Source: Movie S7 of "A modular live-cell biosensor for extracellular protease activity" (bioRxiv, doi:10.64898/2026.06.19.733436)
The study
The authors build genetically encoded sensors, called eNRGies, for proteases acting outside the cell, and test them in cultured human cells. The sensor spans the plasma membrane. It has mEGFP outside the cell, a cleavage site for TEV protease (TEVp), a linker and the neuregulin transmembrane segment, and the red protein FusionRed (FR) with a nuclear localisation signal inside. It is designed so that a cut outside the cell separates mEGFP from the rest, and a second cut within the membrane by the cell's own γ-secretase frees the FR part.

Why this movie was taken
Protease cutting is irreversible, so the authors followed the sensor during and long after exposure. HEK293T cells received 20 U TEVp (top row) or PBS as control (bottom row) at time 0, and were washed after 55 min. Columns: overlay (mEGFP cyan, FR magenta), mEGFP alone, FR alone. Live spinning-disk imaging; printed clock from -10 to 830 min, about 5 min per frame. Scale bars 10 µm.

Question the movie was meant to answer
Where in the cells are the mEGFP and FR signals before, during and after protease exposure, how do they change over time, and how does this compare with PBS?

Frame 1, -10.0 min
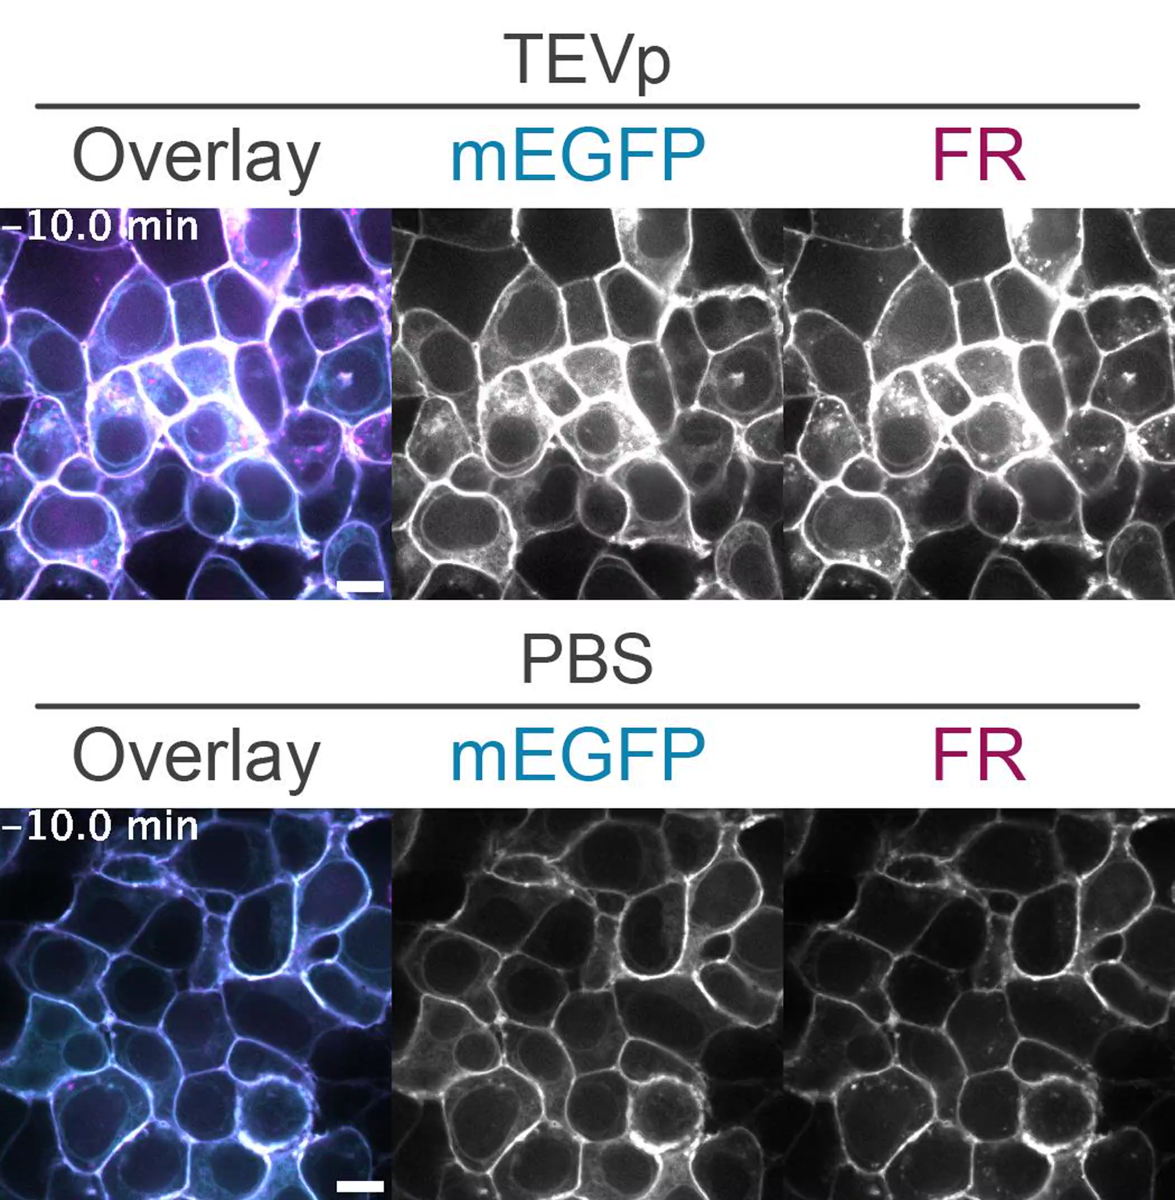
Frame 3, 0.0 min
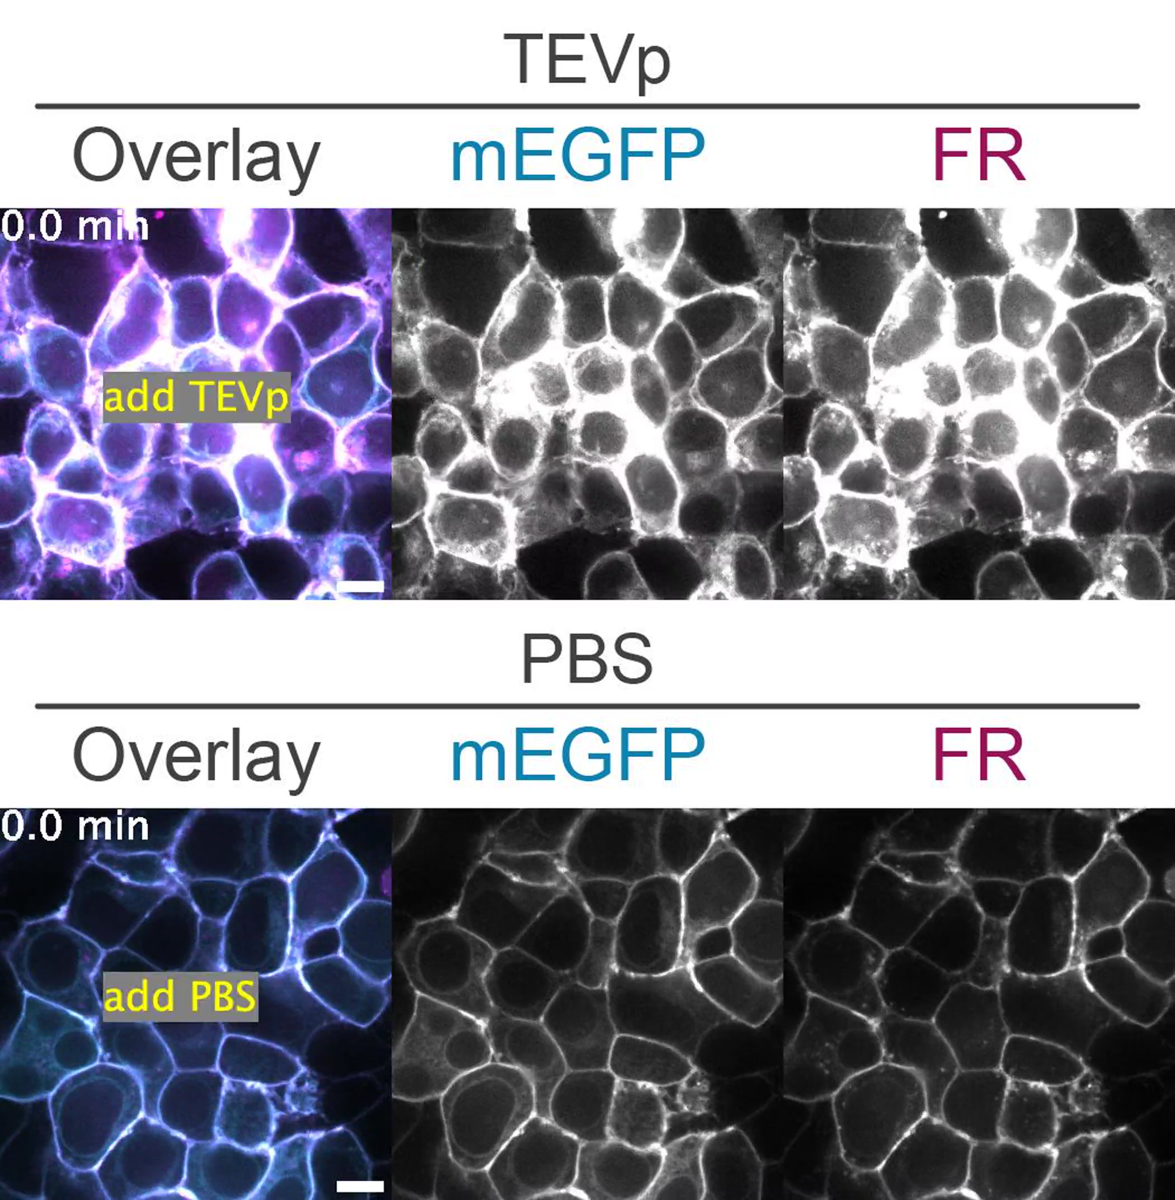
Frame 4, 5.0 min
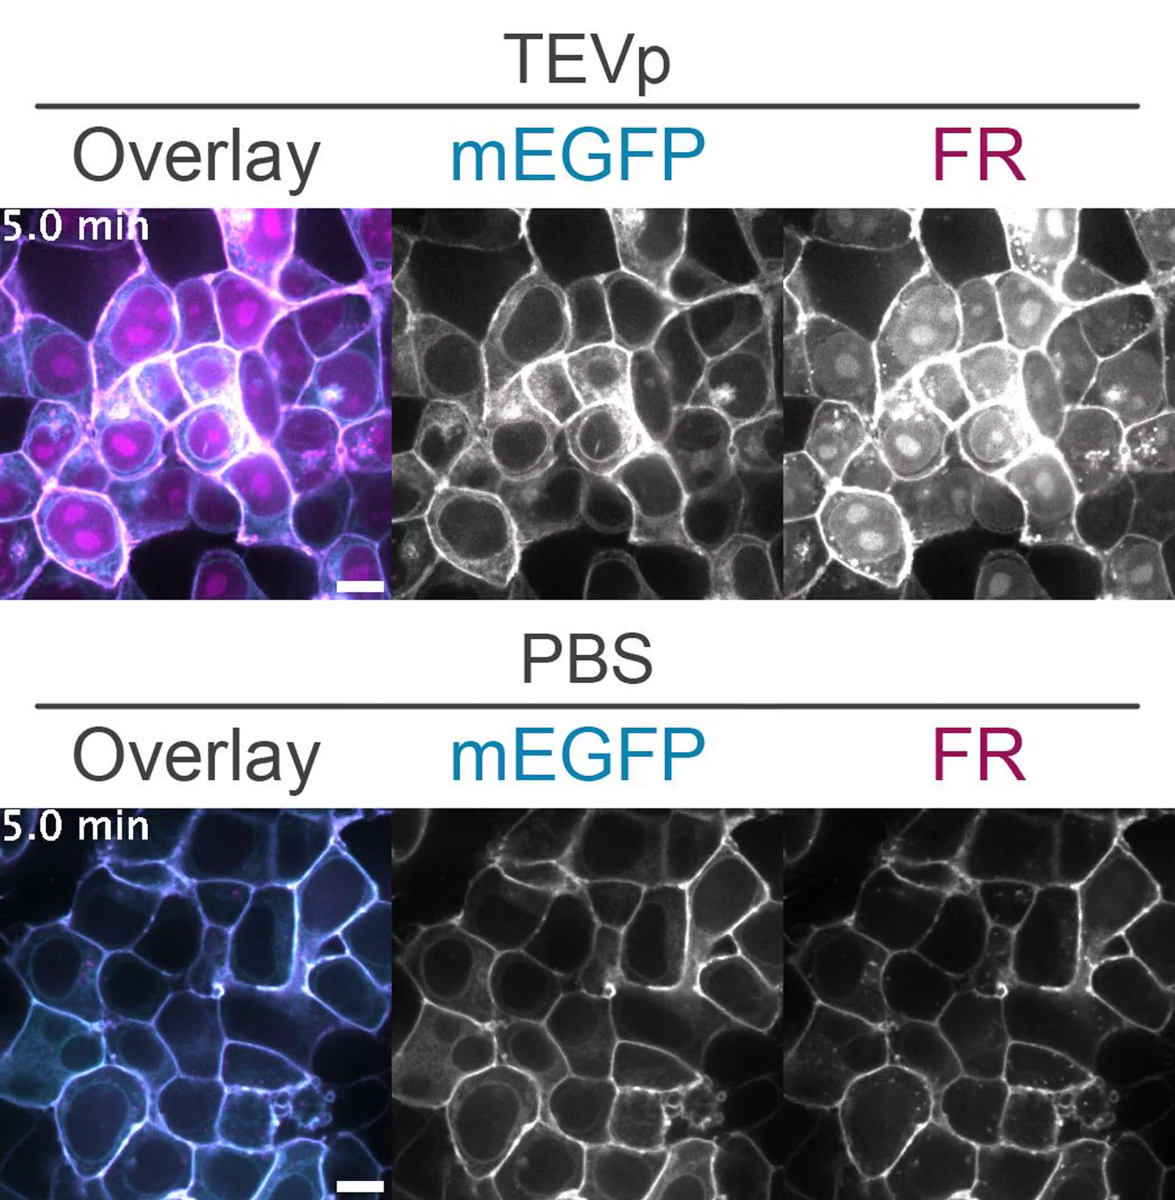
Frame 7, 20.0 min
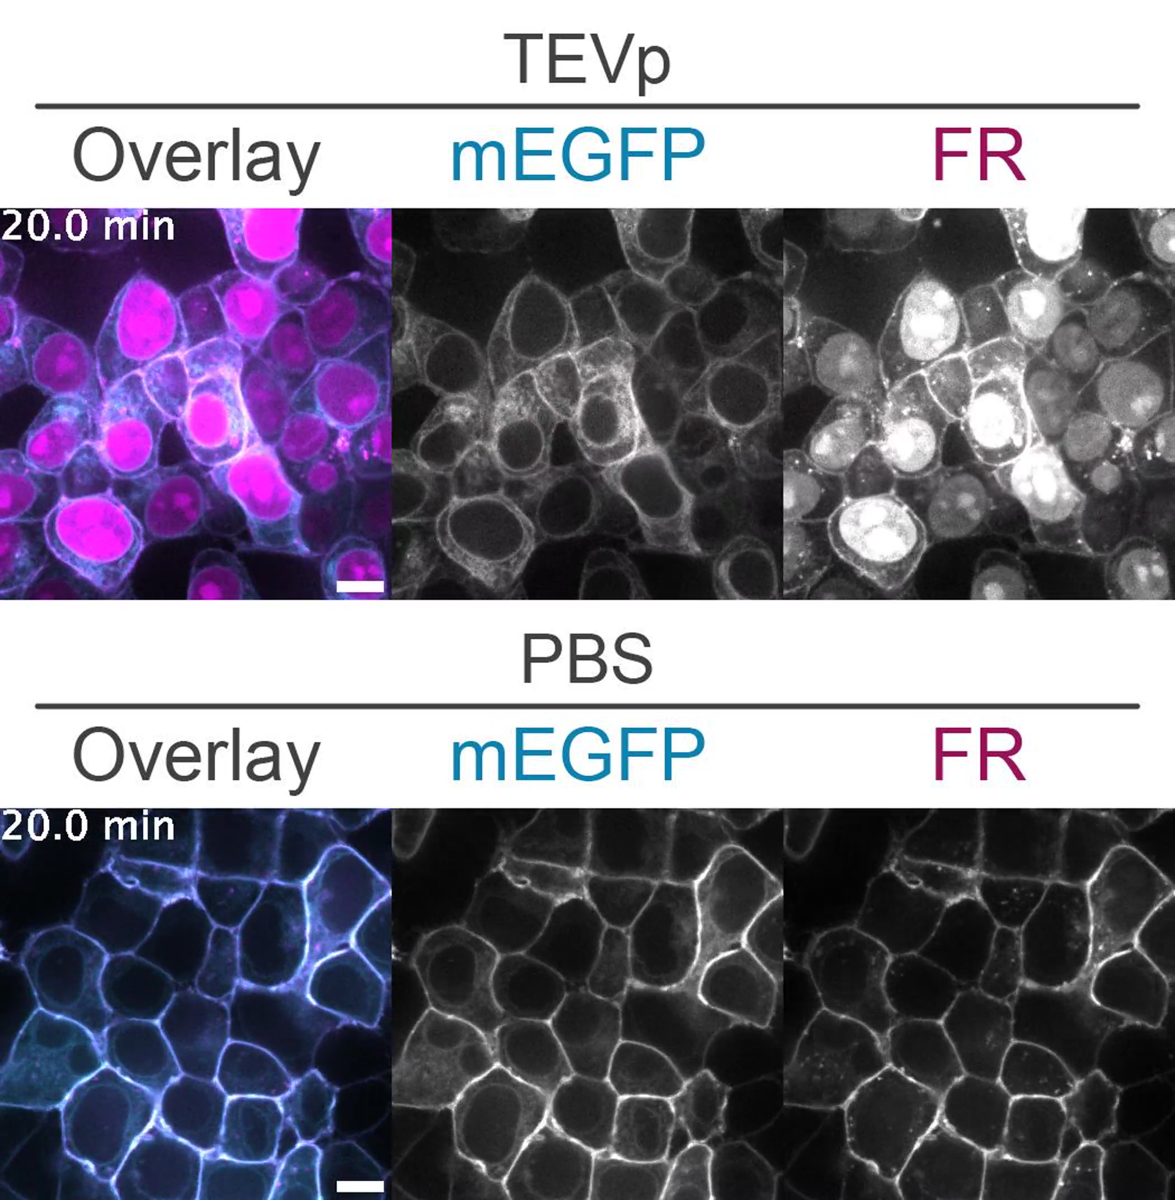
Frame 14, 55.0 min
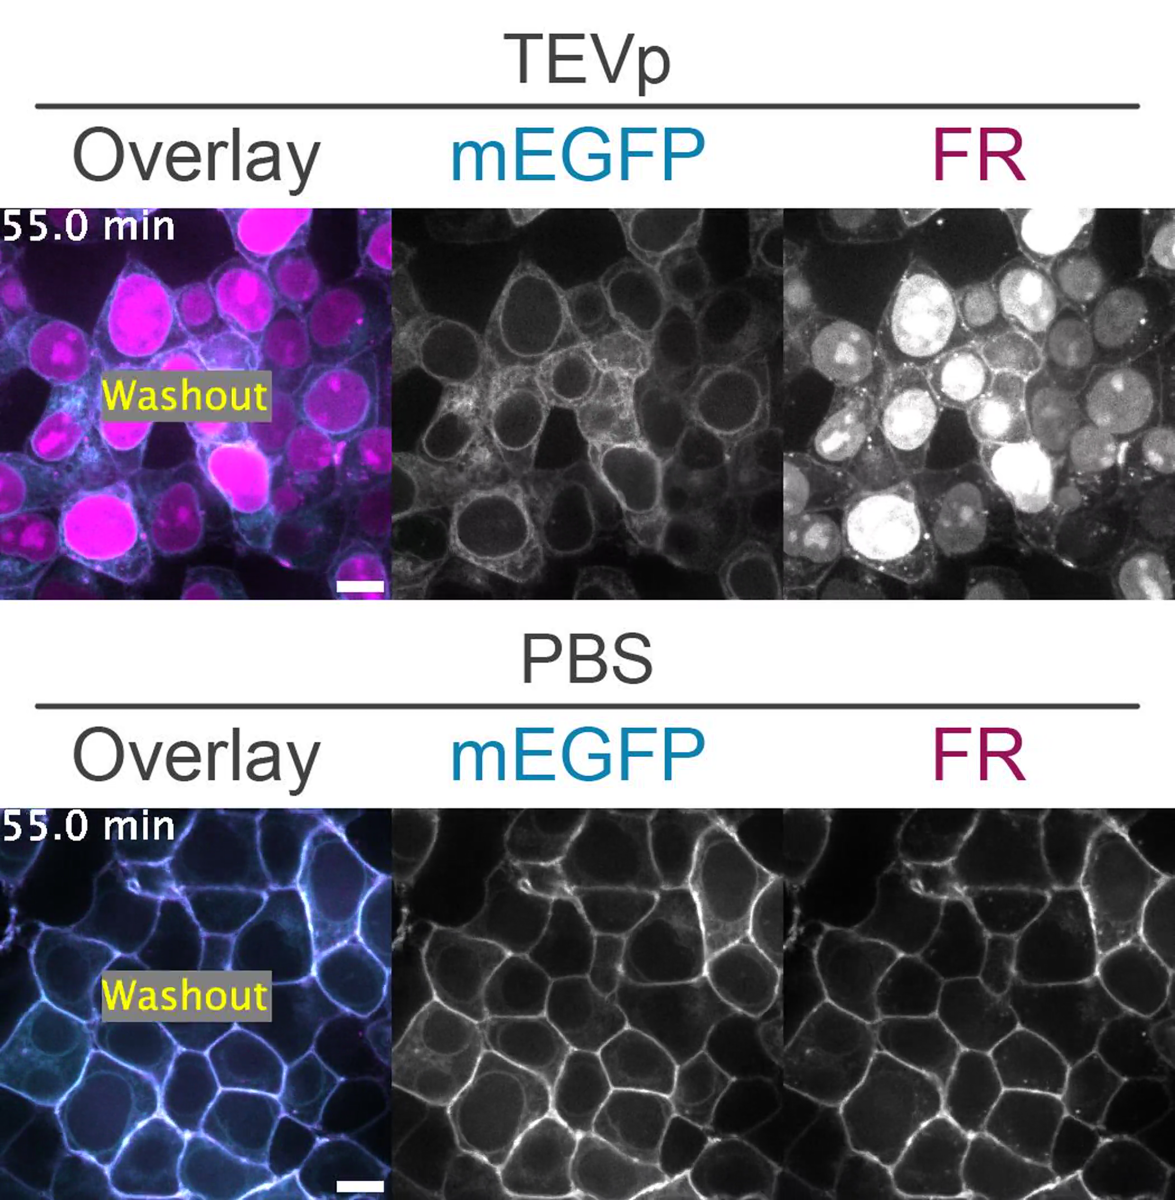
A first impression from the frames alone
The mEGFP/FR balance of intact sensor seems to drift in opposite directions: TEVp cells become mEGFP-rich and PBS cells FR-rich. Seen: PBS borders begin mEGFP-weighted in the overlay and become increasingly FR-weighted by about 500-830 min, with more FR puncta. In the TEVp field, the restored borders and ER-like network are clearly mEGFP-weighted late, although both markers were strong before exposure. The notes treat restored borders only as doubly marked. Known: mEGFP usually becomes fluorescent faster than FusionRed, so a fusion of the two can report protein age. Inference: TEVp destroyed the old surface pool, so its replacement is younger and not yet fully FR-mature, while PBS sensor ages. If so, the sensor could report the age of the surface pool as well as cutting. Residual TEVp would remove mEGFP from borders, the opposite of what is seen. Bleaching alone should push both fields the same way. Caveats: the TEVp field starts near saturation, row scaling is unknown, expression differs and FR puncta weight the PBS overlay.

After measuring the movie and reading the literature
Sensor colour balance shifts; age not shown
After a protease strips a two-colour sensor from the cell surface, the restored surface looks greener than before, but the change does not follow a simple protein-age model, and uncut control cells in other movies mostly drift green rather than red.

What cannot be tested comes first. No raw data, independent border mask, bleaching control, protein-synthesis block or pulse label was available, so the cause of either drift remains inference, from one TEVp and one PBS field.

The sensor carries mEGFP outside and FusionRed inside. The first reader saw TEVp-treated cells end green and PBS cells end red, and read this as surface protein age. The colours are there: with puncta and clipped pixels removed, border mEGFP/FR goes from 1.29 to about 1.0 (1.15 in the last frame) in PBS, and from 0.98 to 1.35-1.54 in TEVp.

The TEVp path is not a steady greening of the border. Cutting releases FR as a haze under the borders. Sharp ridge contrast goes instead from 0.99 to 2.9, down to 1.5 by about 300 min, then stays flat until 780 min. The 2.9 is unreliable, since ridges of the nuclear envelope and ER enter the mask: in two inhibitor panels where FR visibly stays on borders, the metric halves. The late plateau is firmer.

A simple timer model predicts that the excess green nearly vanishes by 560-755 min and that FR recovers 45-67 min after mEGFP. The plateau stays near 1.5-fold, and half-recovery times agree within 10 min. A better candidate, about 60%, is green contrast that survives cutting, as in the one unwashed S6 panel, plus FR haze clearance and bleaching. Against this, FR reaches its minimum 20-30 min after mEGFP, and the first regained contrast is FR-poor; both fit a modest early maturation effect.

The PBS drift is not general. Of seven uncut whole-field panels in S5, S6 and S10, one ends redder, five greener and one unchanged. In S13, 16 of 18 crops end greener, though some dip toward red first. Here cytosol and dim regions change too, and both fields jump together near 800 min, which points to a field or imaging factor, not identified.

The paper already plots the main ingredient. Fig. S5b shows, for eight TEVp experiments, membrane mEGFP recovering to about 0.6 with FR near 0.35, while mean PBS balance moves slightly toward mEGFP, opposite to this movie. The text names FR photobleaching and slow maturation. Fig. 2h was read in text only.

Age readout from fast and slow fluorophores is established (TimerQuant), and a two-colour NRG1 shedding sensor exists. What is left is an untested idea: stripping the surface to reset such a timer. The finding is ordinary and confounded, and does not support the sensor as a surface-age reporter.

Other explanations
A. Surface-age timer: about 20% as a main cause of the TEVp shift, under 5% for both opposite drifts. For: the early signs listed above; cytosol mEGFP-rich relative to border at start in PBS (1.37 v 1.24), but the reverse in TEVp (0.79 v 0.96). Against: with assumed maturation half-times (mEGFP 20, FR 130 min, from memory) and surface half-lives 100-252 min, excess should be 1.02-1.16 at 560 min and 1.01-1.08 at 755, v flat 1.46-1.49; FR half-recovery should lag mEGFP by 45-67 min (23-36 min with 60 min maturation), v -10 to 0 observed. The model has no residual or intracellular pool. PBS ageing would need falling synthesis, untested. B. FR bleaching alone: fits 5 of 7 uncut panels and is named by the authors; does not fit this PBS field. C. Clipping at the TEVp start: contributes; the dim strip says not sufficient. D. Residual TEVp: disfavoured, mEGFP rises from 60 min. E. FR puncta (lysosomal, established idea, untested here): excluded and PBS drift remains. F. Display scaling: unknown; overlay composition roughly constant in the four frames tested.

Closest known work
Nearest opened: PMC4725204 (TimerQuant, passages): fast/slow fluorophore fusions report protein population age and approach steady state, with a Cxcr4b receptor timer; same principle, but calibrated and without proteolytic surface stripping. PMC4929465 (N-CISSOR, passages): two-colour NRG1 shedding sensor in HEK293T with unchanged ratio in DMSO over 1 h and red-only puncta; no washout recovery or age. PMC12322884 (passages): FusionRed pKa 5.76, almost half of molecules with immature chromophore, bleaching half-time 165 s v about 590 s for mKate2 on beads. Abstract only, not opened: PMC6548237, PMC3931630, PMC11864615. Left as new: nothing demonstrated; only the untested idea of using surface stripping to reset a timer.

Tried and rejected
Background-subtracted border ratio was contaminated by diffuse FR after cutting, so ridge contrast was added. The ridge metric passed one check (S6 unwashed TEVp: FR about 0; PBS keeps FR) and only partly passed another: in the two gamma-secretase-inhibitor panels FR visibly stays on borders, but the metric halves (15->7 and 17->7), because mEGFP-defined ridges are then no longer all borders. Early post-cut ridge values are therefore unreliable. Clipping tested with the dim strip; repeated frames excluded. Not possible here: raw ratios, independent border mask, bleaching correction, paired replicate traces, pulse labelling. Literature searches found no use of proteolytic surface stripping to set timer age, but they were limited. My first version gave wrong sums for the regained contrast (+13.1/+15.1); corrected above.

